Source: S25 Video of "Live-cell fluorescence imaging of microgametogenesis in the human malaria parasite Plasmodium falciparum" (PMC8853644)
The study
The authors film live male gametocytes (NF54 strain, cultured in human red blood cells) as they turn into male gametes, and test what inhibitors do to this process. Gametocytes are activated by adding them to ookinete medium at room temperature, which mimics the mosquito midgut.

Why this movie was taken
It is part of the drug tests. The sample was treated with bortezomib, a proteasome inhibitor (25 µM, 3 h at 37°C before imaging). Magenta is SiR-tubulin (microtubules), blue is Vybrant DyeCycle Violet (DNA, signal proportional to DNA mass), green is WGA-488 (red blood cell membrane). Widefield z-stacks, 0.2 µm steps, were deconvolved. The main view is a 3D sectioned rendering in a white bounding box with X, Y and Z axes; the inset at lower right, labelled MIP, is the 2D maximum intensity projection. No clock or scale bar is visible in the supplied frames; the frame interval is not stated.

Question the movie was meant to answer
What do the microtubules, DNA and host cell membrane do over time in an activated male gametocyte treated with bortezomib?

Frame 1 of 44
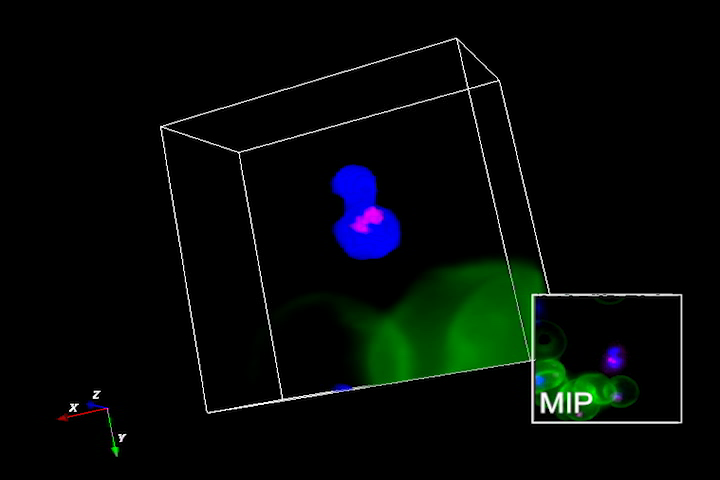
A male gametocyte of *Plasmodium falciparum* sits here among human red blood cells. In the mosquito midgut, a drop in temperature and xanthurenic acid wake such a cell. From other work, it then replicates its genome three times within roughly 10 to 20 minutes, building spindles inside the nucleus and axonemes in the cytoplasm, while it breaks out of its host cell. Eight flagellated gametes finally swim free, each carrying a haploid genome. This fast programme probably needs the proteasome to remove regulatory proteins on schedule: in *P. berghei*, loss of CDC20, which in other cells directs mitotic proteins to destruction, leaves the nucleus stuck at the spindle stage (PMC3285604). Bortezomib therefore asks which steps stall when degradation is blocked.

At this moment the parasite's tubulin forms a short two-part bar, about a quarter of a red-cell diameter long, at the waist between two DNA lobes, with a weak tubulin haze around it. The maximum projection shows the same lobes, so they are not just a threshold effect. In untreated gametocytes of the same study a longer tubulin bar, the spindle, likewise runs between two DNA bodies, so this is probably a short early spindle or a duplicating organising centre; the two cannot be told apart here. DNA content cannot be read from a saturated rendering. WGA outlines neighbouring red cells but no host membrane around this parasite, suggesting that it has already egressed, or that its host membrane is too weakly labelled to appear.

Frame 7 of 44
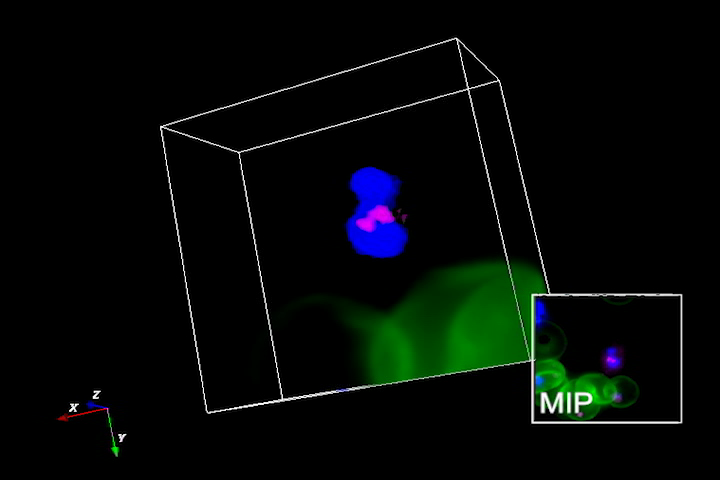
The parasite's microtubules are still confined to a compact assembly against the DNA, and no axoneme has extended. The tubulin resolves into two rounded foci and then appears joined again, so this is not lasting pole separation. A short spindle or paired organising centres turning in view could explain it, because the cell also shifts and seems to rotate slightly. New faint tubulin specks lie just beyond the DNA's edge and persist. They may be short cytoplasmic microtubules, perhaps the first stubs of axonemes, or diffuse tubulin just crossing the display threshold.

The DNA keeps its two lobes, but the neck looks thicker and the lobes more equal in size. A nucleus changing shape, or simply a different viewing angle, fits as well as any moving of chromatin, and the saturated rendering cannot show whether DNA mass has risen. WGA still marks only the neighbouring red cells. A block by bortezomib cannot yet be told from an early stage.

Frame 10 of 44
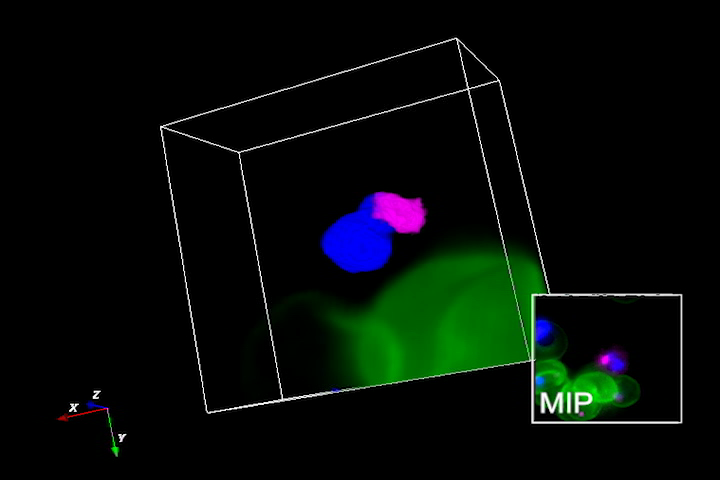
The parasite has gathered more tubulin into one dense mass, which now sits beside the smaller DNA lobe and extends beyond it, instead of lying at the nuclear waist. The two small foci and faint specks seen earlier have given way to this single clump. All of this appears in one step, in which the red cells also shift and another parasite's DNA appears at the field's edge; unrecorded time has probably passed, so the change need not have been fast. The cell has also turned, which could expose hidden tubulin, but in the maximum projection, where nothing is hidden, the focus is nearly twice as large and clearly brighter. Real accumulation is therefore likely, probably by microtubules growing from an organising centre.

Much of the mass lies outside the DNA signal, which favours cytoplasmic microtubules, perhaps early axonemes bundled together, over a spindle alone. No separate fibre can be seen, but this surface rendering would merge closely packed axonemes into one lump, and aggregated tubulin is another possibility. The DNA remains one large lobe joined to a smaller, partly covered one, so neither replication nor nuclear division can be claimed. Microtubule assembly seems to proceed despite bortezomib; whether it can be organised into axonemes is still open.

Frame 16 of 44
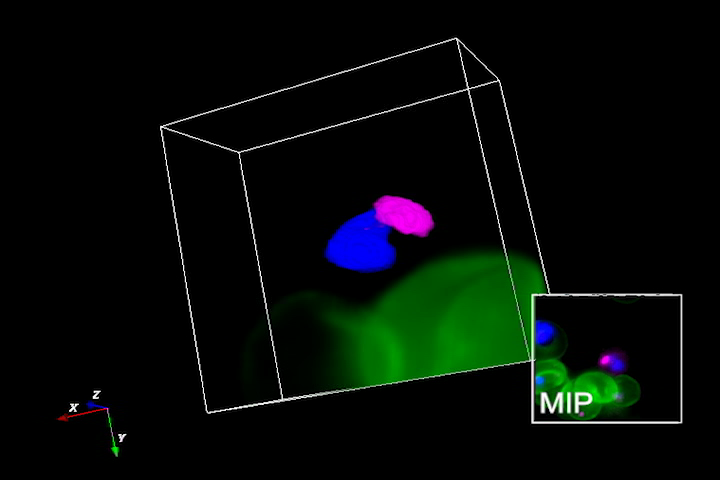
The parasite holds its tubulin in one compact body at the end of the nucleus. The mass becomes smoother and more elongated, and its focus in the maximum projection keeps its brightness and off-centre place while the weak haze around it fades a little. That makes the earlier accumulation look lasting rather than a product of rotation. A short bundle of microtubules packed around an organising centre would look like this, but so would a tubulin aggregate.

The DNA changes from two lobes into one curved body that tapers toward the tubulin, so the earlier lobes were probably parts of one bent nucleus; in other work the male nucleus stays undivided through its replication rounds (PMC12222016). The taper may mean that the nucleus is tethered to the organising centre, as is known in *Plasmodium*, though continued turning of the cell could also reshape the outline. Tiny tubulin specks now appear over the DNA; they might be spindle microtubules, but sit close to the display threshold. WGA shows no change around the parasite. The steady tubulin signal is not evidence of a stall, because these views are so alike that little time may separate them.

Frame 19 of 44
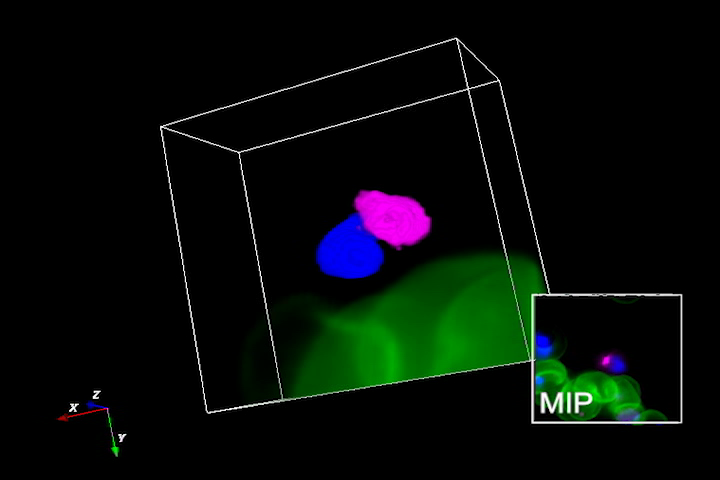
The parasite's tubulin body looks larger, but a real gain is doubtful. In the rendering it broadens into a lumpy mass with a blunt extension on one side and a tiny spur on the other, nearly doubling its outline. In the maximum projection, however, the bright focus becomes somewhat smaller and its total signal falls. A body that turns its broad face toward us, or thickens in depth, would fit both views, as would a change in how the rendering thresholds weak signal. The change comes in one step, together with a rearrangement of the red cells, so time has probably been skipped again. No separate axoneme can be made out, and microtubules packed near the organising centre remain the simplest reading of a dense SiR-tubulin mass.

The nucleus now looks rounder, with its narrow end still against the tubulin, so the two remain associated as the cell shifts. The DNA outline is no larger, but the tubulin covers part of it, so this neither shows nor excludes replication. No separated spindle poles or second nucleus appear, and WGA still reveals no host membrane around the parasite.

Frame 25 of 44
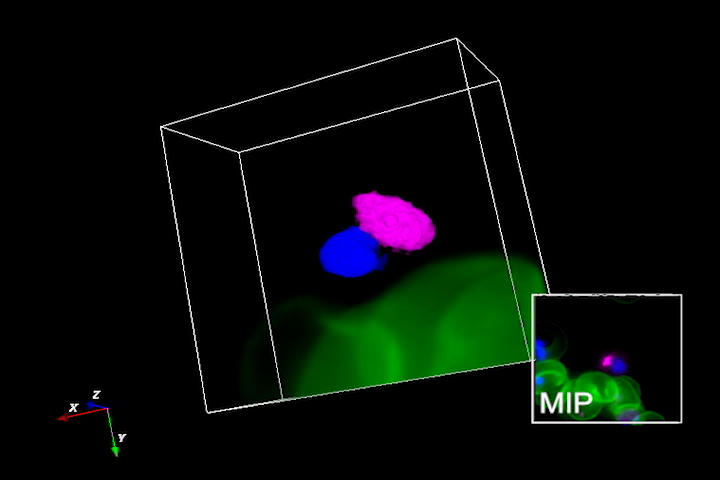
The parasite keeps its microtubules massed at one side of the nucleus and adds to them modestly: the tubulin body lengthens only slightly and stays blunt, while its focus in the maximum projection grows brighter and larger by about a third. This gain comes without a clear turn of the cell, so it probably reflects more polymer packing around the organising centre. Its edge frays and then partly smooths, so these tiny projections are not convincing fibres. That fits microtubules still forming under bortezomib, although a tubulin aggregate remains possible.

The DNA body becomes shorter and rounder as its taper toward the tubulin recedes, and a faint, ragged fringe appears on its tubulin-facing flank, then becomes smaller but remains. Chromatin may be shifting or loosening there, but dye near the display threshold or a turn of the nucleus could do the same. The DNA also dims in the maximum projection, where tubulin hides less of it, so the smaller outline is at least partly dye fading. It gives no support for genome replication and does not prove DNA loss. The fringe is too faint to count as a second nucleus.

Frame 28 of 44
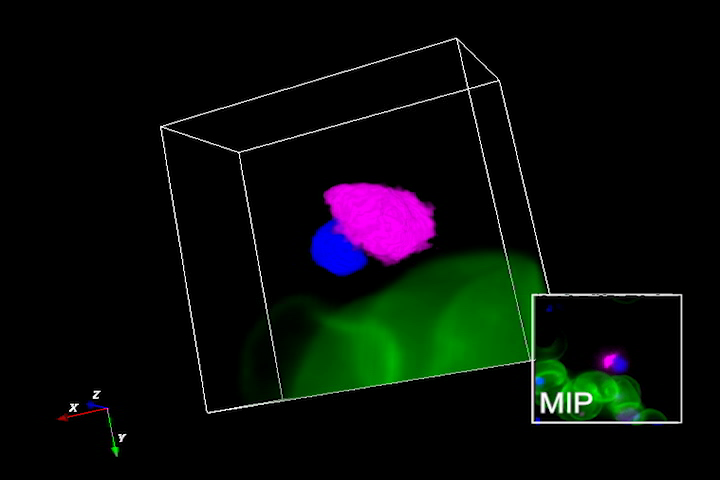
The parasite has added a good deal of tubulin on most sides: the mass broadens well past its former outline, including over the nucleus. The maximum projection supports a real gain, because the bright focus nearly doubles in area and stretches to half a red-cell diameter, inside a wider haze that turning alone would not readily produce. The focus also becomes wedge-shaped, with an arm along the edge of the nucleus. Microtubules are probably spreading from the organising centre around the nucleus, where axonemes normally coil (PMC10719364), but individual bundles cannot be resolved. Another parasite's DNA leaves the field in the same step, so time was probably skipped and the gain need not have been quick. Weak signal crossing the display threshold, or greater SiR-tubulin uptake by a stressed cell, could also contribute.

The nucleus stays compact and pressed against the tubulin, with no second DNA body. Its visible part is smaller mainly because tubulin now covers it, and the faint fringe is gone or hidden, so chromatin loosening gains no support. Bortezomib-treated tubulin thus still accumulates on one side; whether any of it is axonemal remains unclear. WGA still shows no host membrane around the parasite.

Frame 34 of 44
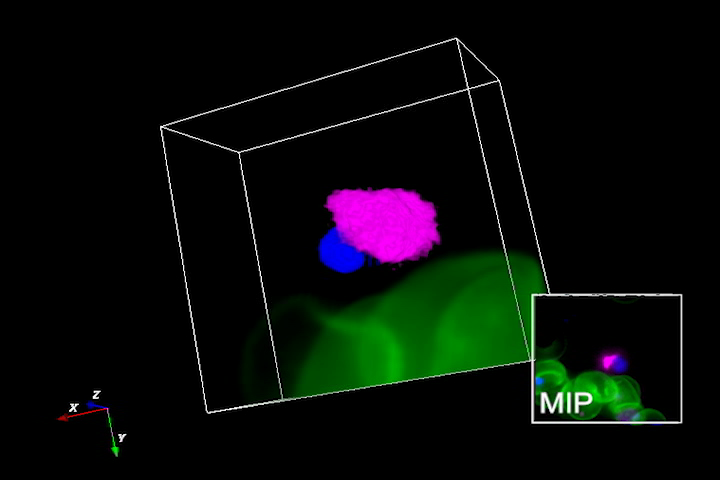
The parasite's tubulin is steady: the mass keeps the same overall size, becoming blunter and slightly notched, and in the maximum projection the wedge-shaped focus beside the DNA keeps its brightness and extent. The earlier increase was therefore not a brief fluctuation. Microtubules are probably being held or slightly rearranged around the organising centre, and no separate long fibre is visible. A tubulin aggregate would look similar. The views here are so alike that little time may separate them, so this steadiness does not show that assembly has slowed.

The nucleus shows a smaller, rounder exposed part, still pressed against the tubulin. Faint DNA streaks appear partway through the interval beside the tubulin and persist, so the fringe seen before was probably hidden rather than lost. They could be chromatin at the nuclear edge, but they are too close to the display threshold to show decondensation or division. DNA signal in a neighbouring cell also fades, so some of the nuclear shrinkage may be dye bleaching rather than DNA loss or compaction. Nothing here supports continuing genome replication, and WGA shows no change around the parasite.

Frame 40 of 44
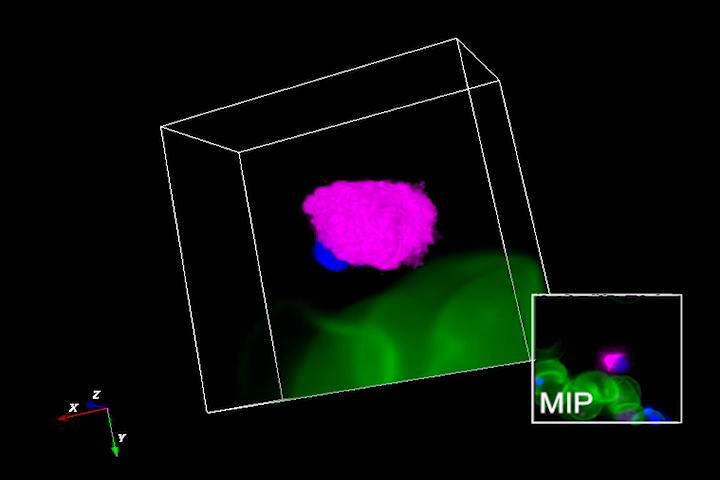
The parasite's tubulin has grown again: the mass widens and spreads over the nucleus in a single step in the first half of the interval, and afterwards its size holds while its far edge frays. The maximum projection shows the bright focus about half as large again, and tubulin in a neighbouring cell does not brighten, so turning or a display change is unlikely to explain the gain. DNA from another cell appears at the field's edge in the same step, so the jump probably spans unrecorded time rather than a burst of growth. Microtubules are probably still assembling around the organising centre and spreading along the nucleus. The frayed edge contains no discrete fibre, though axonemes packed within the mass would not be resolved, and an aggregate remains possible.

The nucleus is being covered rather than clearly shrinking: its DNA remains a single body of similar size beside the tubulin in the maximum projection, with no sign of division. The bright DNA signal among the red cells at the field's edge probably comes from another parasite drifting in, so it says little about dye bleaching here. WGA still reveals no host membrane around the gametocyte.

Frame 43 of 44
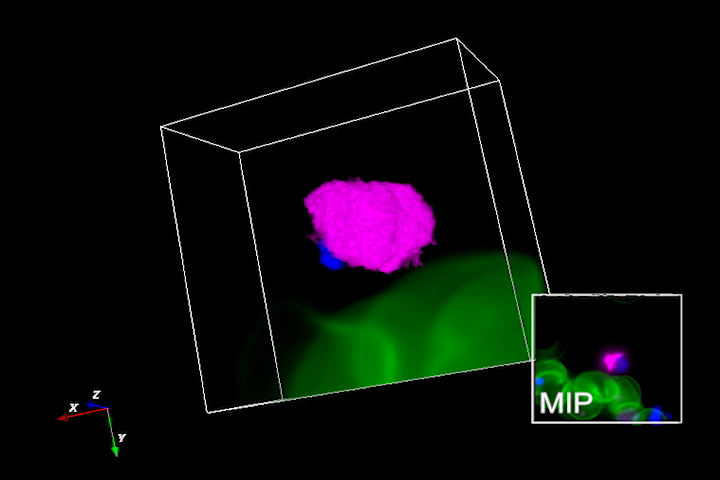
The parasite ends almost where the last note left it: its microtubules stay massed beside a single nucleus, and the tubulin body holds its size, becoming only slightly more angular. Its frayed far edge persists and a tiny spur appears beside the exposed DNA, but both are too short and ragged to count as axonemes. Across the movie, then, the tubulin focus lengthens from about a quarter to well over half a red-cell diameter, always on one side of the nucleus once it has left the waist. The jumps in its growth coincide with changes elsewhere in the field, so they say little about its tempo. Polymerisation evidently continues under bortezomib, but this view cannot show that axonemes are missing. Other bortezomib-treated gametocytes of the study show a tubulin crescent, or curved fibres fanning from one side around the nucleus, whereas an untreated one has two opposed organising poles. A one-sided bundle of unresolved axonemes is therefore a good alternative to an aggregate; failure of the poles to separate is my guess at its cause.

The exposed part of the nucleus shrinks again, although the tubulin barely spreads. The maximum projection still shows one DNA body against the tubulin, dimmer than before, so dye fading or a slight turn is likelier than DNA loss. No division, gamete release or host membrane around the parasite is visible; whether it had already left its red cell remains unresolved.

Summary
After activation, a male gametocyte normally replicates its DNA three times, builds spindles and eight axonemes, leaves its red cell and releases flagellated gametes. This bortezomib-treated parasite showed only part of that programme. There is no clock, so times are frame numbers. The movie holds five groups of closely similar views (frames 1–9, 10–18, 19–27, 28–36, 37–44); between groups the parasite, red cells and other parasites' DNA change together, so time was probably skipped there.

At frame 1 tubulin formed a short bar at the waist of a two-lobed DNA body, probably an early spindle or a duplicating organising centre. By frame 10 it was a dense mass beside the DNA. It looked broader at frame 19, though the maximum projection did not confirm a gain, and it was clearly larger at frames 28 and 37, then steady to frame 43. Its focus lengthened from about a quarter to well over half a red-cell diameter. SiR-tubulin favours polymer, so microtubules probably kept assembling around an organising centre, although aggregation or rising dye uptake could contribute.

The DNA lost its two-lobed outline by frame 16, becoming a single rounder body, increasingly hidden by tubulin and fading. No distinct axoneme, nuclear division or gamete release appeared.

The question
The movie answers this partly. For microtubules it is fairly clear: tubulin signal increases on one side of the nucleus (frames 1, 10, 28, 37). Whether axonemes formed is not clear. In an untreated parasite of the study, looping filaments visible in the projection merge into one block in the rendering, so axonemes packed in this mass would be missed. For DNA, the parasite keeps one body and shows no division. Its signal drops within each group of views and recovers at most partly between them, as expected of dye bleaching. An eight-fold rise is not seen, but early saturation, tubulin cover and bleaching prevent measurement of DNA mass. For the host membrane, WGA outlines neighbouring red cells but none around the parasite from frame 1 onward, so egress was either already complete or undetectable. Other treated parasites in the study include at least one still enclosed by a WGA-labelled membrane and one with none visible. One cell without timing cannot assign the defect to bortezomib.

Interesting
First, tubulin gathers on one side of the nucleus. An untreated gametocyte of the study shows a spindle bar and then two opposed tubulin masses, while three other bortezomib-treated cells show a one-sided crescent or fibres fanning from one side. Organising poles may have failed to separate, or misfolded tubulin may be collecting as an aggregate. I am fairly sure of the asymmetry, unsure of its cause. Expansion microscopy with centrin, tubulin and basal-body markers could distinguish these.

Second, bortezomib need not act only through the mitotic destruction machinery. *P. berghei* lacking CDC20 still replicates its DNA and coils normal-looking axonemes around the nucleus, but stalls at the spindle stage (PMC3285604). A one-sided tubulin mass differs from that, so other proteasome targets or general protein stress may matter; confidence is low. Comparing CDC20 loss, bortezomib and a second proteasome inhibitor in *P. falciparum* would test it.

Third, the nucleus changes from two lobes with tubulin between them to one rounder body with tubulin at its side. An early spindle may have collapsed to one pole, or the nucleus may simply have turned and rounded during a skipped interval; confidence is low. Continuous imaging with a nuclear-envelope and a kinetochore marker would decide.

